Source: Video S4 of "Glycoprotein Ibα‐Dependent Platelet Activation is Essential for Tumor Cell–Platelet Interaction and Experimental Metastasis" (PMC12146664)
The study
The authors inject B16F10 mouse melanoma cells into the veins of mice and image the live lung by spinning disk intravital microscopy. They compare wild-type mice with mice lacking the C-terminal ten residues of the platelet receptor GPIbα (10aa-/-), mice lacking PKCα, and mice given PKC inhibitors.

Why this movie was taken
If it is Video S4, it shows the lung of a 10aa-/- mouse 6 hours after injection, for comparison with a wild-type mouse in a separate video. Genotype, treatment and time after injection cannot be confirmed from the frames. Red is platelet (thrombus) fluorescence; green is most likely GFP-labelled B16F10 cells. The purple signal is not explained in the available text. Single panel; the printed clock runs from 0 to about 5 min, about 3 s per frame. Scale bar 10 µm.

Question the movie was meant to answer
Where are platelets and tumor cells in the living lung relative to each other, and does this change during the recording?

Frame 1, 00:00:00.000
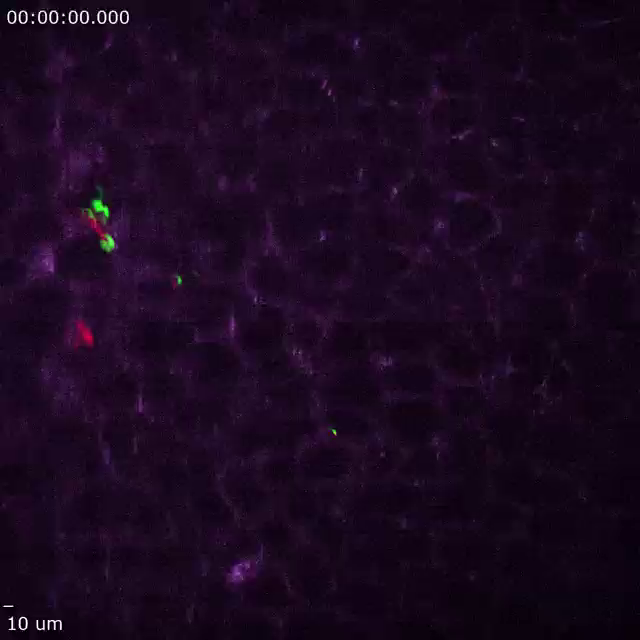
The living mouse lung is a mesh of capillaries wrapped around air-filled alveoli, and it is the first fine vascular bed that vein-injected melanoma cells meet. B16F10 cells are wider than most of these capillaries, so they tend to lodge there. Other work shows that platelets then gather on arrested tumor cells, shielding them from shear and NK cells [PMC11025228] and releasing factors that help them leave the vessel. GPIbα, the platelet receptor for von Willebrand factor, signals partly through its cytoplasmic tail; the experiment asks whether losing the tail's last ten residues, or PKCα activity, alters this partnership.

Here, tumor cells are sparse. Two GFP-positive bodies of roughly cell size, one irregular with a thin extension and one rounded, lie with a platelet strand running between them, so this platelet deposit is in close apposition to tumor material. A second platelet aggregate sits about 90 µm away with no visible tumor cell. Two much smaller GFP spots, one with platelet signal beside it and the other with platelet signal over it, are probably fragments or cell edges grazing the focal plane. The faint unidentified signal outlines dark, rounded spaces, probably alveoli, and may mark vessels or septa. One frame cannot show whether these contacts are stable, or whether the strand is a true thrombus.

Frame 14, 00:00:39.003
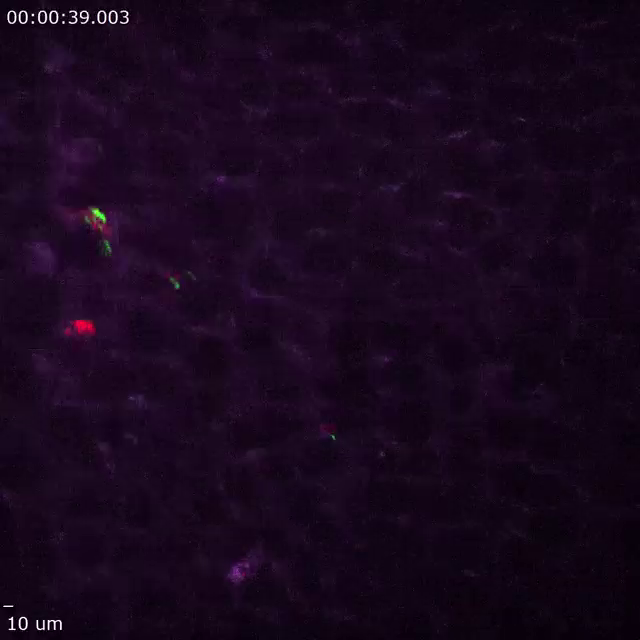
Tumor cells and platelet deposits stay lodged at the same sites for 39 s, so blood flow is not carrying them away, as expected if the cells are wedged or adherent. Their outlines change within seconds but return to similar shapes, which points to breathing and heartbeat moving the lung through the focal plane rather than to cell crawling or clot remodelling. In matching views at 0:09, 0:24 and 0:36 the lower GFP body is a hook about 18 µm across that curves around the airspace margin, and the upper one keeps the same branches.

These shifting slices add detail. The platelet strand stays beside the two larger GFP bodies, with another small platelet patch nearby. Both small GFP sites keep platelets next to them: one resolves into two GFP spots with a thin platelet strand alongside and a dim second patch about 20 µm away. The separate aggregate often appears as an incomplete ring around a dark core, perhaps platelets lining a small lumen or surrounding an unlabelled cell; it still shows no GFP. I see no clear recruitment or shedding of platelets, and 39 s is too short to judge thrombus stability.

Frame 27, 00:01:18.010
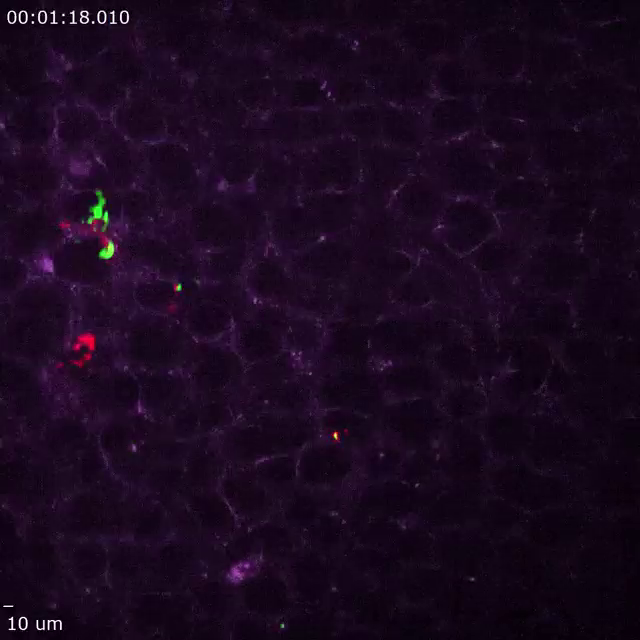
The tumor cells and platelets remain lodged at the same sites in the alveolar wall, with no clear crawling, detachment or clot growth. When the lung is briefly still, the unidentified signal resolves thin septa around polygonal airspaces. The two larger GFP-positive bodies lie along the margin of one, and the lower curves around its edge, as expected for cells squeezed into a septal capillary. Their irregular outlines recur in each sharp view, as does a tiny GFP spot far from them, so that spot is probably not a new arrival.

At the latest time, platelet signal overlaps both small GFP sites instead of lying beside them. The separate aggregate shifts the same way while GFP and septa barely move, so motion between sequentially recorded channels is likelier than platelet migration. My earlier side-by-side placement was therefore too literal: platelets may sit directly on the tumor material, though their exact contact remains uncertain. The aggregate still looks like an incomplete ring without GFP.

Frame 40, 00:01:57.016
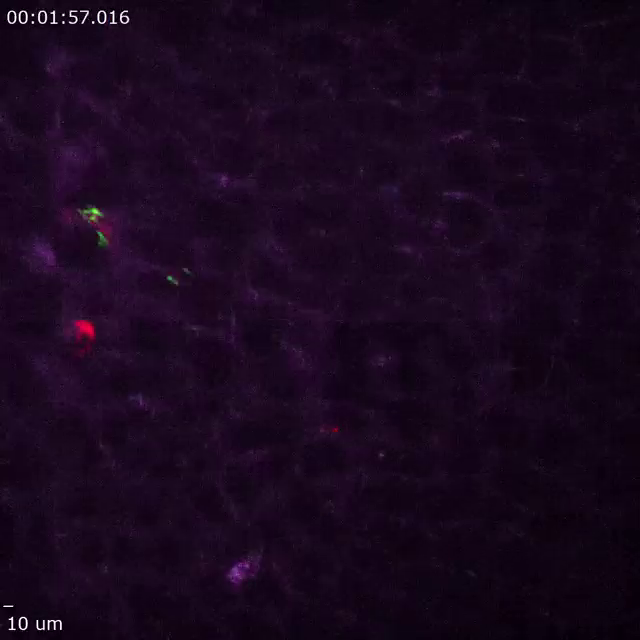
The tumor cells and their platelets are still lodged where they were, but the lower GFP body is changing shape in a way that does not reverse. In the view that shows the upper body's long arm and lobes, the upper body looks the same at 1:12, 1:33 and 1:54, while the lower one's hook shortens: it spans about 16 µm at 1:12 and about 12 µm by 1:54, and it turns to lie along the septal wall. A cell pulling in a process, slipping along its capillary, or a local tilt of the wall could each do this; the movie cannot choose. The platelet strand still joins it to the upper body.

The dim, shrunken views at 1:36 and now are different: they recur and reverse within seconds, so they are probably breathing phases caught by the 3 s sampling rather than cell death.

The small sites fit this: one now shows GFP without clear platelets and the other platelets without GFP, but both showed the two together at 1:45. Neither has clearly separated.

The GFP-free aggregate is a broken ring at 1:18 and 1:45 but a more solid cap at 1:36 and 1:57. This weakens my earlier idea of an open lumen; it may be a hollow or cup-shaped platelet mass, though motion blur could also fill the gap. It shows no sustained growth.

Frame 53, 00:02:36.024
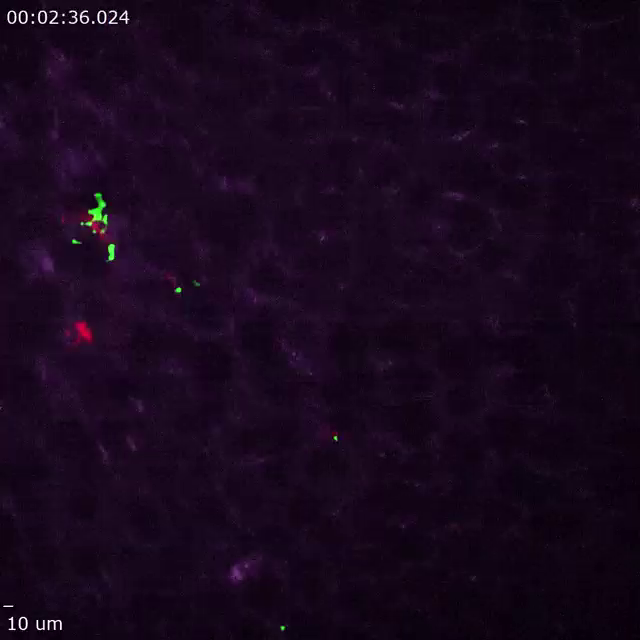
The lower GFP body finishes changing shape in this interval: its hook is gone and it is now a narrow rod on the septal wall. In views where the upper body matches lobe for lobe, the lower body is about 12 µm wide at 1:54 but 7–9 µm at 2:09, 2:15, 2:21 and now, and its centre lies about 5 µm farther from the airspace than in the first minute. The upper body and the septa line up as before, so a shift of the whole lung does not explain it. About 10 µm withdrawn in roughly a minute is fast for crawling; recoil of a process or slippage in a capillary is my guess. The GFP fleck across the airspace margin has become brighter, so a local tilt of this wall remains possible.

Otherwise the sites are stable. The dim view at 1:57 returns at 2:18 and 2:24, and the bright, lobed view returns repeatedly, at irregular intervals, so that brightening is sampled breathing and not new GFP. The upper body's lobes surround a core of platelet signal; they could be one cell squeezed through branching capillaries, or a cell shedding fragments.

At both small sites, GFP and platelets alternate between overlapping and lying slightly apart, so they probably stay associated. The GFP-free aggregate varies between a compact patch and a hollow hook, without a lasting gain in size.

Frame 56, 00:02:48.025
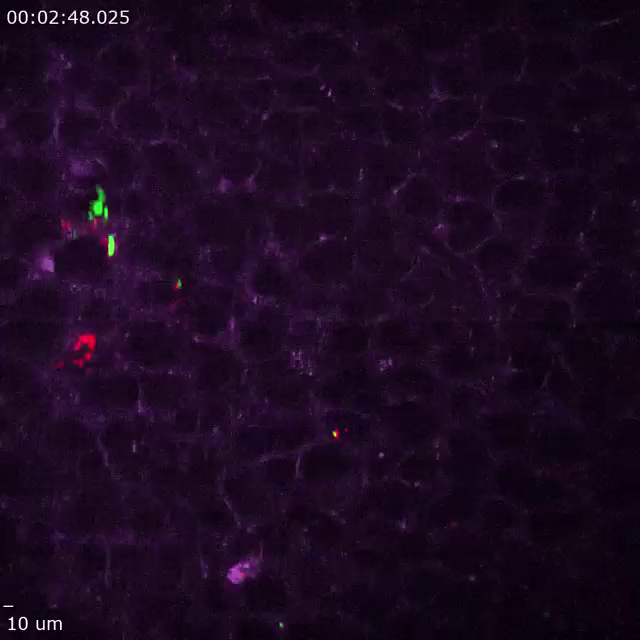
The tumor cells and platelets remain lodged at the same sites; the lung moves through the focal plane and shows a different cut of them. The upper GFP-positive body loses its small lobes by 2:48, becoming a compact, elongated shape, while the lower one stays a narrow rod on the airspace margin. The upper body's change is too abrupt for crawling, since the lobed view held almost unchanged from 2:36 to 2:42. In this same elongated view at 1:18 the lower body was twice as broad, so its loss of the hook holds at a second depth. Platelet signal still fills the gap between the bodies. The septa sharpened between 2:36 and 2:42 although the GFP did not change, which further supports recording of the channels at different moments.

At the nearer small site, platelets switch to the opposite side of the GFP; at the farther one they now overlap it, so neither shows a real change in contact.

The GFP-free aggregate is again a broken ring, as the septa resolve crisply. That favours a real hollow, perhaps around an unlabelled cell or a residual lumen.

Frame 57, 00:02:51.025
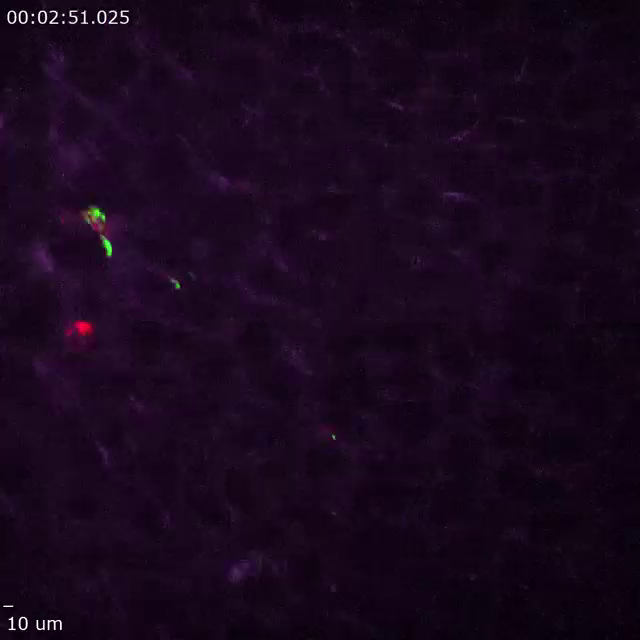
The tumor cells and platelets are still lodged; within one 3 s step the lung has moved to another phase, and nearly all the septal detail is lost. The upper GFP-positive body drops its long arm and appears as a compact cluster of lobes with platelet signal among them, while the lower one curves along the airspace margin again. Platelets bridge the now narrower gap, but a shift this sudden is more likely a new slice than two cells closing on each other.

The nearer small site again shows two GFP spots with a faint platelet strand, as it did early on, so that arrangement persists. At the farther one, GFP and dim platelet signal lie slightly apart, within their usual variation.

The GFP-free aggregate changes from a broken ring to a bright cap on a dim, rounded body about 30 µm across. This fits a cup-shaped platelet mass cut at another depth, though blur could also fill the hollow. That width seems large for one unlabelled cell, slightly weakening that option.

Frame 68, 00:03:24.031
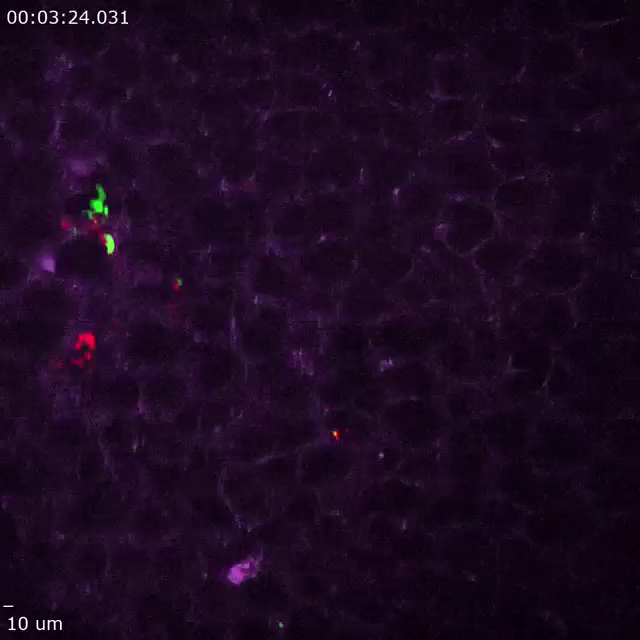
The tumor cells and platelets stay lodged for another 33 s, with no visible detachment, crawling or lasting growth. The upper GFP-positive body regains its long arm and lobes by 2:57 and shows nearly the same shape at 3:18, while platelet signal still bridges it to the rod-like lower body. At 3:24 platelet signal overlaps the edge of the lower body, but channel timing limits any claim of new contact. The compact 2:51 view recurs at irregular intervals, as expected if the 3 s sampling drifts against breathing.

The nearer small site regains two GFP spots at 3:12, then shows one beside platelets; platelets again overlap the farther site's GFP.

The GFP-free aggregate is a bright cap over a dimmer, dark-cored underside at 2:57 and 3:12, and a clear broken ring at 3:03 and 3:18. The hollow therefore shows to some degree in most cuts, whether or not the septa are sharp. A cup-shaped platelet mass cut at different depths remains plausible.

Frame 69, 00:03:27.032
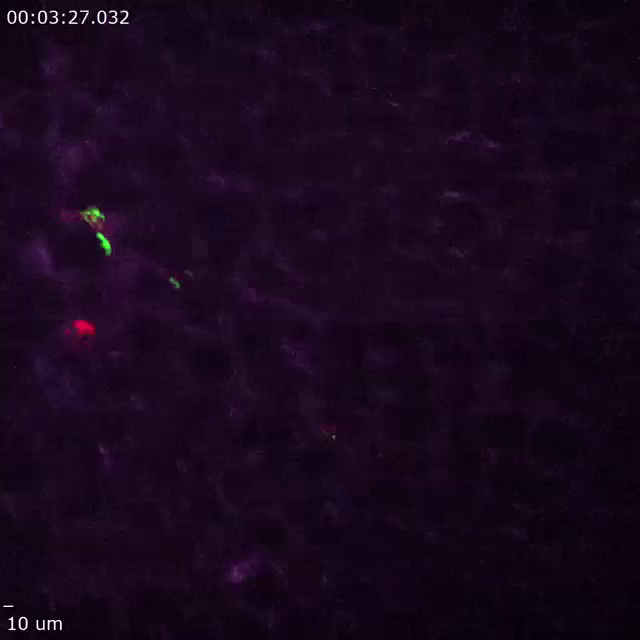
The tumor cells and platelets are still lodged, and the abrupt change in 3 s is again a different lung phase rather than cell movement. The upper GFP-positive body loses its long arm and becomes a compact, lacy cluster with platelet signal threaded through it, while the lower one curves along the airspace margin. This closely matches 2:51, so that view does recur, 36 s later, which supports drifting respiratory sampling over real retraction.

The platelet overlap on the lower body at 3:24 is gone, so it was not lasting new contact. Platelet signal mingled with the upper body has now appeared in two matching views, making close association there more convincing, although depth blur and channel timing could still create some overlap.

The nearer small site again shows two GFP spots with faint platelets between them; the farther one keeps both signals, now dim. The GFP-free aggregate returns to a bright cap over a faint, partly hollow body, consistent with a stable cup-shaped platelet mass.

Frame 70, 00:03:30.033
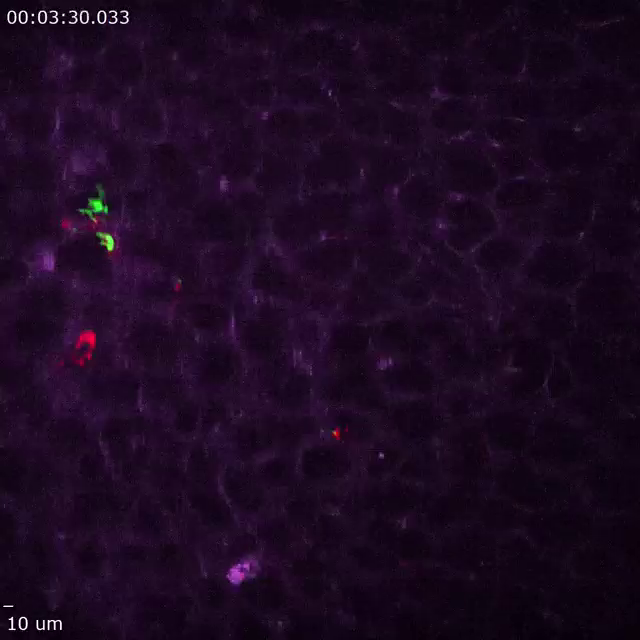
The tumor cells and platelets remain lodged, and this 3 s change again looks like lung motion bringing another depth into view. The upper GFP-positive body regains its long arm and side branches as many septa sharpen, so its compact form at 3:27 was not lasting retraction.

Platelets still occupy the gap between the two larger bodies, but now lie mostly below the upper one instead of threading through it; their close association holds, while the apparent intermingling depends on depth or channel timing. Platelet signal also reappears in a notch and along the edge of the lower body, as at 3:24. At the small sites, GFP sits on the airspace-facing or upper side of the platelets in both of these frames and shifts the other way at 3:27, so this overlap follows motion between channels and does not show contact.

The nearer small site shows platelets with a trace of GFP, while platelets at the farther one brighten over its GFP, probably without recruitment. The GFP-free aggregate is a broken ring again, supporting a lasting cup or hollow.

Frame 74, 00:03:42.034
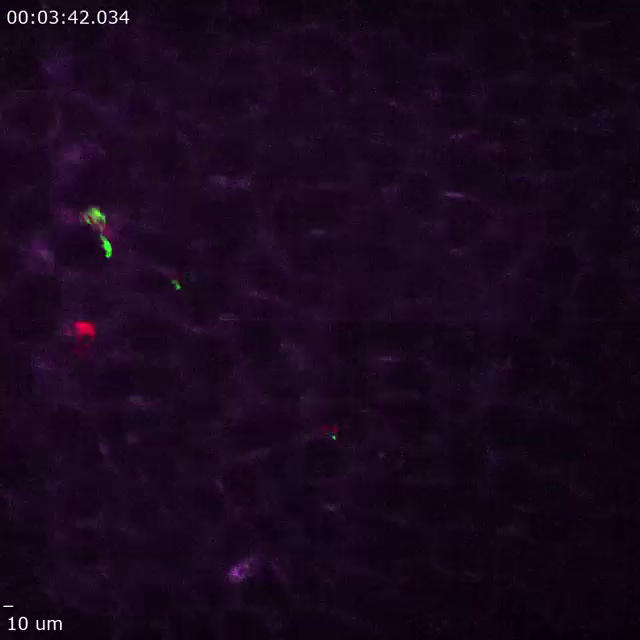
The tumor cells and platelets are still lodged after another 12 s, and the lung is now alternating between two main views of them. The upper GFP-positive body shows its long arm and lobes almost identically at 3:33 and 3:39, with a separate GFP fleck across the airspace margin both times. It is compact at 3:36 and again now. A cell could hardly retract, re-extend and retract so exactly in 9 s, so different depths are being sampled.

The platelet strand links the upper body to the top of the lower one at 3:39 and now, making this the best-supported contact. The notch of the lower body holds no clear platelets in the sharp views.

The nearer small site passes from two GFP spots to one beside platelets, and the farther keeps both signals close together. The GFP-free aggregate stays a bright cap over a dimmer body, with no sign of lasting growth.

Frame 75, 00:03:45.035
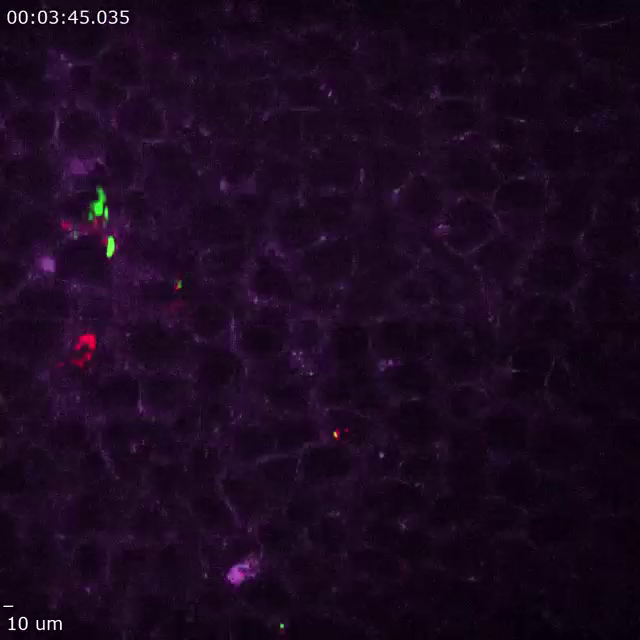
The tumor cells and platelets remain lodged, and the lung has returned within 3 s to the phase in which septa around many airspaces are sharp. The upper GFP-positive body again shows its long arm and side lobes and the lower one is a short rod on the airspace margin, so 3:42 was another slice rather than a retracted cell. The tiny, distant GFP spot also returns, as in earlier sharp views, so it is probably resident.

Platelets lie beneath the upper body and touch the top of the lower one, so this bridge is seen in both main views. At the nearer small site, platelets flank the GFP, and a second, dim platelet patch lies about 20 µm away; it has come and gone there since 0:06, so it is a resident deposit rather than a new arrival. At the farther site platelets overlap the GFP, with a small platelet speck beside it that was already there at 1:18.

The GFP-free aggregate is a broken ring again, consistent with a lasting hollow and no net growth.

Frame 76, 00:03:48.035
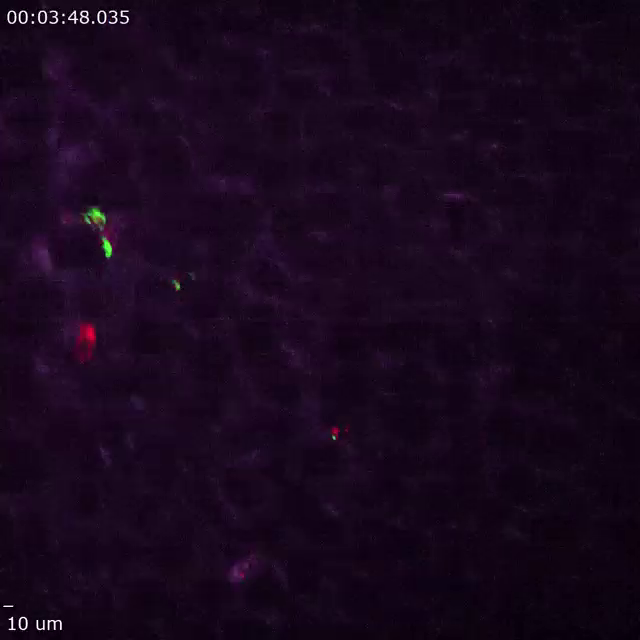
The tumor cells and platelets stay lodged, and in 3 s the lung has moved back to the phase that blurs most septa. The upper GFP-positive body loses its long arm and becomes a lacy, compact cluster with platelet signal threaded through it, while the lower one curves along the airspace margin. This matches 2:51 and 3:27, so it is most likely another cut through the same cells, not retraction. Platelets still fill the gap between the two bodies, as expected for a deposit that holds its place.

The dim platelet patch near the closer small site drops out of view, as it has in earlier frames of this phase; that site again shows two GFP spots, with only faint platelet signal. At the farther site, GFP now lies just below the platelets rather than under them, and the neighbouring platelet speck persists through this phase change, suggesting a small resident deposit.

The GFP-free aggregate returns to a bright cap over a dimmer body, without lasting growth.

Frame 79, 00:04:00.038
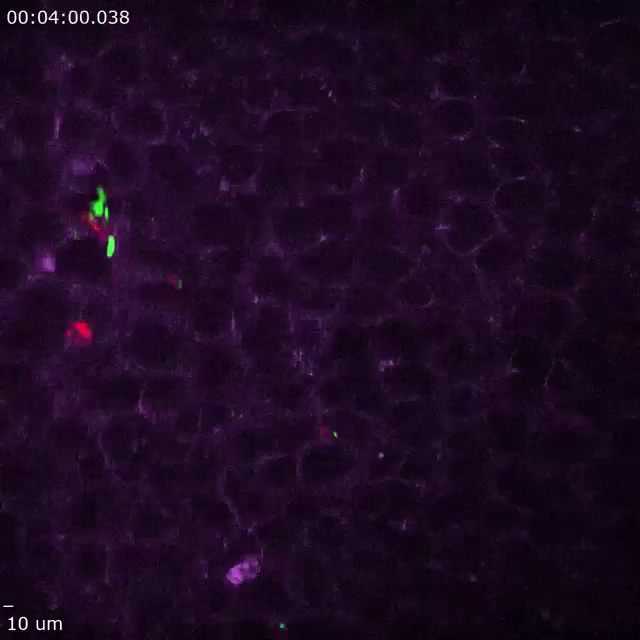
The tumor cells and platelets remain lodged while the lung moves through at least three cuts of them in 12 s. The upper GFP-positive body branches at 3:51, is lacy and compact at 3:57, then appears upright and elongated above a rod-like lower body, much as at 2:48. That recurrence argues against crawling, and platelets still bridge the two bodies.

Platelet signal lies at the notch or edge of the lower body at 3:51 and 3:57, though not now. At 3:57 the nearer small site's GFP is displaced from its platelets in the same direction, so this is more likely motion between channels than a deposit along the cell.

At the nearer small site, the dim platelet patch about 20 µm away returns at 3:51, as expected of a resident deposit that drifts in and out of focus. At the farther site, GFP now lies beside dim platelets.

The GFP-free aggregate is hollow at 3:51 and 3:57 but a smaller, more filled patch now, again fitting a cup-shaped mass cut differently, without lasting growth or loss.

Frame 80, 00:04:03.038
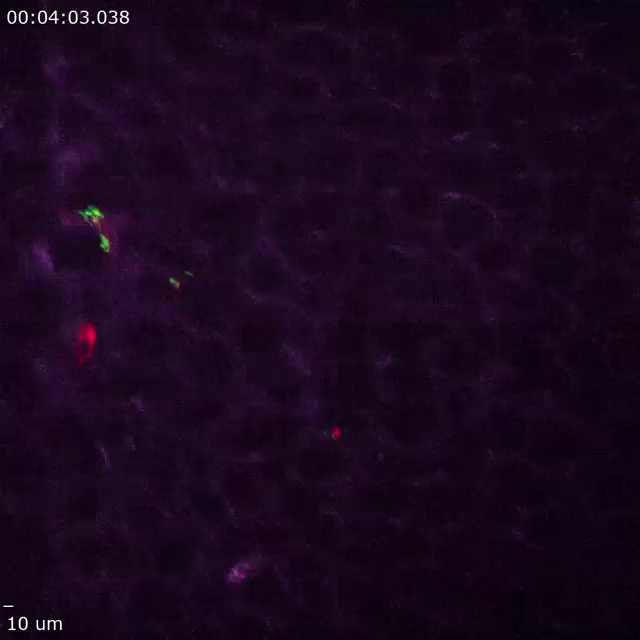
The tumor cells and platelets are still lodged; in 3 s the lung has returned to the phase that blurs most septa. The upper GFP-positive body changes from upright and elongated to the lacy, compact cluster seen at 2:51, 3:27 and 3:48, so another slice is far likelier than a cell rounding up.

Faint platelet signal now runs from beneath the upper body down the side of the lower one facing away from the airspace. The same strip was clearest in the first minute, at 0:12 and 0:33, and it appears when GFP at the small sites is displaced the opposite way from its platelets. It is therefore probably the bridging strand recorded at another moment of the breath, not a separate deposit along the cell.

The nearer small site again shows two GFP spots, one overlapping platelet signal at its end. At the farther site, platelets brighten while GFP almost disappears, within its usual alternation and so not evidence of recruitment. The GFP-free aggregate goes from a small patch to an elongated cap over a hollow body, again consistent with a stable cup rather than growth.

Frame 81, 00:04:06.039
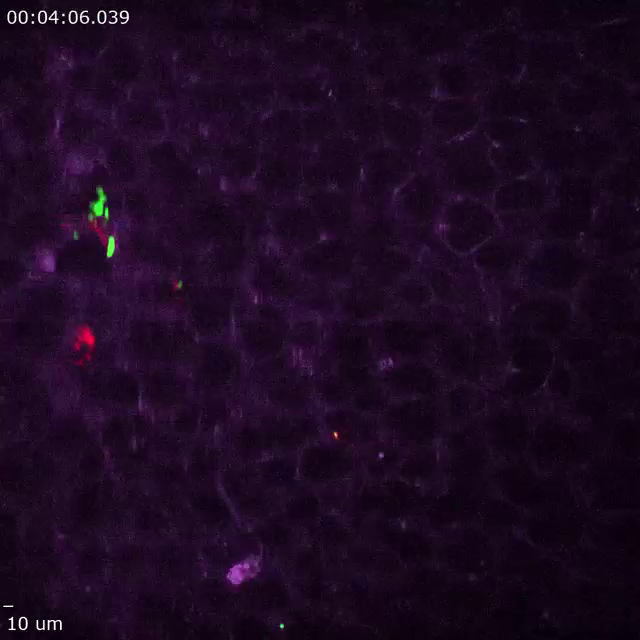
The tumor cells and platelets remain lodged, and within 3 s the lung is back in the phase that sharpens many septa. The upper GFP-positive body again shows its arm and side lobes, the separate GFP fleck reappears across the airspace margin, and the distant GFP spot returns, so the compact 4:03 view was another slice rather than retraction.

Platelets still run from beneath the upper body to the top of the lower one, but no longer clearly down its side, so a deposit extending there remains unproven.

At the nearer small site, one GFP spot touches platelets. The dim platelet patch about 20 µm away shows faintly in both phases, as expected of a resident deposit. At the farther site, GFP and platelets overlap again.

The GFP-free aggregate is a patchier broken ring at the same place, with no lasting growth or shedding.

